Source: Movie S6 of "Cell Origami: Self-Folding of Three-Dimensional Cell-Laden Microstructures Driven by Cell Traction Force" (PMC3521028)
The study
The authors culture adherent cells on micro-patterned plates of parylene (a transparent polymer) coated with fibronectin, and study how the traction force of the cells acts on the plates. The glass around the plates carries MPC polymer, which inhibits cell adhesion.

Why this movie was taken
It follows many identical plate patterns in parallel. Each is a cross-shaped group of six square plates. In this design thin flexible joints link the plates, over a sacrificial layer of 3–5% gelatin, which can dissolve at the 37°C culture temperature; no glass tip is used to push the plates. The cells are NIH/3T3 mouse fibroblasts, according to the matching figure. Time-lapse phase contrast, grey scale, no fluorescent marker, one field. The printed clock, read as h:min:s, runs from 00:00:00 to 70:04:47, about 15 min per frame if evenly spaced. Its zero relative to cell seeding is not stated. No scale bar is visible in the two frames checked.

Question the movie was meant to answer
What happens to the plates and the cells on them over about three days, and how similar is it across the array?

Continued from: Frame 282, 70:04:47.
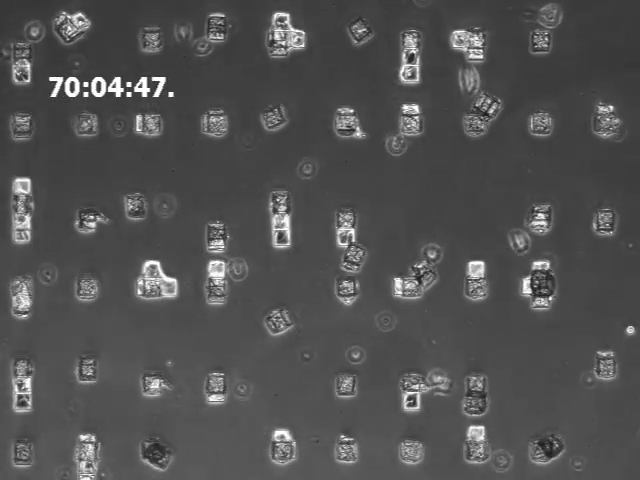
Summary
NIH/3T3 fibroblasts attach to the fibronectin-coated plates and pull through actin–myosin bundles. Cells spanning a joint load it and can swing plates up once the gelatin beneath lets go; that release is inferred, not seen. At 00:00 the cells are already spread, and nearly every net lies flat. Single plates yield from about 1 h, often after hours of stillness. Long-arm tips go first in rows two, four and six, and mainly side plates in the others. By 22–27 h folding spreads from plate to plate, and the nets farthest right in rows four and six become nearly closed boxes. The fourth-row one works loose at 31:50 and by 35:05 has moved against its neighbour in one piece. Many nets collapse between 38 and 55 h, some within 15–75 minutes, others slowly, and several swing the whole head over the long arm. From about 42 h more bodies come free, some before closing. By 70:04 most nets are compact or nearly so, although about a third still have a plate out. Sustained contraction, cell contacts and the joints probably hold the folds.

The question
The movie answers it partly. It shows clearly that cell-covered flat nets fold progressively, without a glass tip, toward compact, probably cubic bodies: compare 00:00, 26:34, 38:04, 54:49 and 70:04. Graded foreshortening (13:27, 37:19–38:04), an edge-on side plate (37:04) and a spoked hexagon (51:19) support true folding over plate loss. The endpoint is broadly shared, but synchrony is poor: copies of the same design differ by tens of hours, and at 70:04 about a third remain incomplete. A top view cannot prove closure, and some bodies drift away. This movie has no contractility-blocked or cell-free control. In Movie S2 a plate pair carrying cardiomyocytes tips and opens again repeatedly, as expected if contraction drives it, so traction is well supported as the cause but not tested here.

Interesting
1. The first joint to yield follows the plate design. At 26:34, sixteen of the twenty nets in rows two and four have lost the ringed tip, whereas only two tips in rows one, three and five have folded, each after both ringed side arms. The ring may alter release or cell anchorage. I am confident of the pattern, not the cause. Moving or omitting the ring, and imaging fluorescent gelatin and paxillin, would test this.

2. Nets often wait for hours, then collapse quickly, and the rightmost column tends to lead. Local gelatin loss probably sets the wait: in Movies S1 and S3, cell-carrying plates pushed free with a tip fold within the short clip, and in later work 3T3-carrying plates folded within 2 minutes of dissolving an alginate layer, against three days over gelatin [PMC5852161]. Growing cell number could still contribute. I am fairly sure of the timing, less of the gradient. Counting nuclei, blocking proliferation and varying gelatin thickness would separate these.

3. Some nets detach before closing, with different outcomes. Row one's sixth turned at 41:49 with its top plate out and drew it in by about 43:34, whereas row one's second, loose at 65:04, still projects plates at 70:04. External anchorage therefore does not seem essential, and how far folding had gone at release may matter more, though this rests on few cases. Releasing nets early, or adding blebbistatin to open and closed bodies, would test whether anchorage and contraction are needed.

